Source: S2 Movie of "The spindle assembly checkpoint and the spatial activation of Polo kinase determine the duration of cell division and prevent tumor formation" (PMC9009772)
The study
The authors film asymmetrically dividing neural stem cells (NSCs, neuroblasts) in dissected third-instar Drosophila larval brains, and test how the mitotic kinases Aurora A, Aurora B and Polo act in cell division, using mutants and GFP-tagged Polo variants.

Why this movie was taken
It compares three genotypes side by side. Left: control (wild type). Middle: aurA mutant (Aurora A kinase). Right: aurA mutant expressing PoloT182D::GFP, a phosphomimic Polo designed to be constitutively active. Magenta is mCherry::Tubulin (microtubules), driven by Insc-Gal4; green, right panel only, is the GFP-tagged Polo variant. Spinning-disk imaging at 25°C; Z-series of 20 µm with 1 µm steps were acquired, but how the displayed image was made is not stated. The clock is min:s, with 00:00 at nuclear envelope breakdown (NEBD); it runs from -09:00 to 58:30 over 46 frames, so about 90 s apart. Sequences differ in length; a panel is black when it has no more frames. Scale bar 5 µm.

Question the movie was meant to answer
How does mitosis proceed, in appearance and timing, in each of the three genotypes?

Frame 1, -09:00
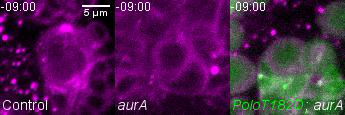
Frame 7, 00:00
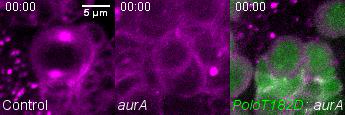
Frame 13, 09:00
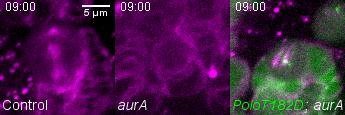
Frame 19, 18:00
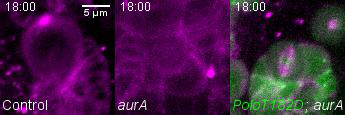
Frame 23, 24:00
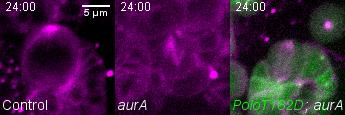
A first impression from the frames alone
The aurA nucleus still excludes tubulin long after the clock's NEBD. At 00:00 and for several minutes afterwards the aurA nucleus remains a clear tubulin-poor disc, and its outline fades only gradually until about 16:30; the control fills within one 90 s interval. Either the envelope leaks partially for about 15 min (slow pore or lamina disassembly, reduced microtubule tearing), or zero was set by another sign and true opening came later. The second option matters: if zero is early, the reported mitotic delay of aurA includes a long prophase-like phase and the mitotic arrest itself is shorter. A gradual rather than abrupt rise favours slow permeabilisation, but drift in focus could also blur it.

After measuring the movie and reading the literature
One mutant nucleus admits tubulin slowly
In the one filmed fly neural stem cell lacking Aurora A, tubulin fills the nucleus gradually and nears the surrounding level roughly 7 to 14 minutes after the movie's stated nuclear opening, whereas the one control nucleus fills within a single frame.

What cannot be tested comes first. Whether the envelope leaks needs a nuclear reporter, an envelope marker, the z-stack and more aurA cells. The movie offers one aurA cell, one control, and one cell of each other genotype.

In a normal neuroblast tubulin stays out of the nucleus until the envelope becomes permeable, then floods in. The control does this: darkest at 00:00, near cytoplasmic level at 01:30. The aurA cell (1 of 1) does not. Its nucleus is a clear tubulin-poor disc at 00:00 and for several frames after. The nucleus-to-ring ratio goes from 0.53 at -9:00 to 0.59 at zero, 0.71 at 7:30, 0.88 at 10:30 and about 1 at 19:30. It passes 0.85 at 11.6 min against 1.1 min in the control.

Several measurements limit this. Judged against the left cytoplasm, filling is nearly complete by 7:30-9:00. The rise is already under way at -9:00 with the same slope, so zero marks no visible event and haze may contribute. Focus can mask exclusion: the control's closed nucleus reads 0.81 at -9:00. In favour, one deep dark compartment in the panel did not brighten, and bleaching acts the other way.

The two proposed explanations are compatible. The paper scores entry when nuclear tubulin increases. That rule is sharp for an abrupt fill and arbitrary for a slow one, so an early zero is likely (about 75%). Slow opening as real biology is about even. Single polo, T182D;polo and T182D;aurA cells fill at intermediate speed, and PoloWT;polo fills like the control. That ordering hints at an Aurora A-Polo role but, at one cell each, does not show it. Both kinases are implicated in nuclear breakdown in C. elegans, where nuclear tubulin marks permeabilisation. In wild-type neuroblasts the envelope persists while pores disassemble.

Fig 3A shows the same cell: NEBD at 00:00, next frame 21:00, anaphase 45:00. Moving zero to 7.5-12 min leaves about 33-38 min, so the large delay stands, while about a sixth to a quarter of this cell's scored mitosis would be slow opening. A referee doubted tubulin-based timing; the authors replied that NEB is a discrete, punctual event. In this one cell it does not look discrete.

Deciding test: re-score the authors' aurA stacks from first rise to equilibration, and film an NLS reporter. The nearest paper by title could not be opened.

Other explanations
(a) Early zero, ordinary opening near 7:30-9:00: for, ratio step 0.71->0.84, ring drop 105->91, left-sector ratio 0.95 by 9:00; against, steady rise before and after, no sharp break in the fit. About 30%; not excluded.
(b) Focus drift or haze filling the disc: for, constant slope from -9, slight sharpness loss, and the control shows that focus can hide exclusion (0.81 at -9:00); against, one deep dark compartment unchanged and the spindle later appears in the same view. About 20% as the sole cause; likely a contributor.
(c) Bleaching or display scaling: would lower the nucleus; rejected, <3%.
(d) Tubulin import through intact pores before opening: compatible with the pre-zero rise, untested; about 5%.
(e) Absent microtubule tearing causes the slowness: a possible mechanism inside slow permeabilisation, not separable here.
(f) Persistent spindle envelope excluding tubulin: the envelope persists in wild-type neuroblasts, yet the control fills within 1.5 min; unlikely.

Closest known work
Nearest opened: PMC10355831 (passages), C. elegans zygote. Same: soluble nuclear tubulin as the sign of permeabilisation; Aurora A and PLK-1 implicated in NEBD. Differs: organism, direct pore markers, mechanism tested. It cites Portier 2007 (PMC2973840), Aurora A in nuclear envelope breakdown, nearest by title, NOT opened (unavailable).
PMC4660220 (passages): same lab, aurA neuroblast mitotic delay from NEBD; no envelope kinetics in the passages read.
PMC8491657 (passages): wild-type neuroblast semi-closed mitosis with pore disassembly; no aurA.
PMC5700101 (passages): Polo nuclear entry before NEB in Drosophila cells; no aurA neuroblasts.
PMC6392335 (abstract only): Aurora B needed for timely NEBD in Cryptococcus.
Left as new: one aurA fly neuroblast with gradual tubulin entry, and the ambiguity this gives to its clock zero.

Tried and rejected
Sigmoid fit of the aurA curve: poorly constrained (midpoint 15+-6 min), replaced by threshold crossings. Two-slope fit: only modestly better than a line (RSS 34 vs 43), break ill-defined at 5-9 min, so no discrete opening time is claimed. Cytoplasm sector for T182D;aurA in a check fell outside the cell; discarded and redone. Second neuroblast at upper right of that panel: moved, fixed ROI unusable, so not counted. Half-height radius: too noisy once contrast fell, so it cannot rule out z-drift. Spindle index: also transiently high (1.44-1.58) at 3:00-4:30 in aurA, where no spindle is visible, so spindle onset is read from the images. Bleaching and repeated frames rejected.

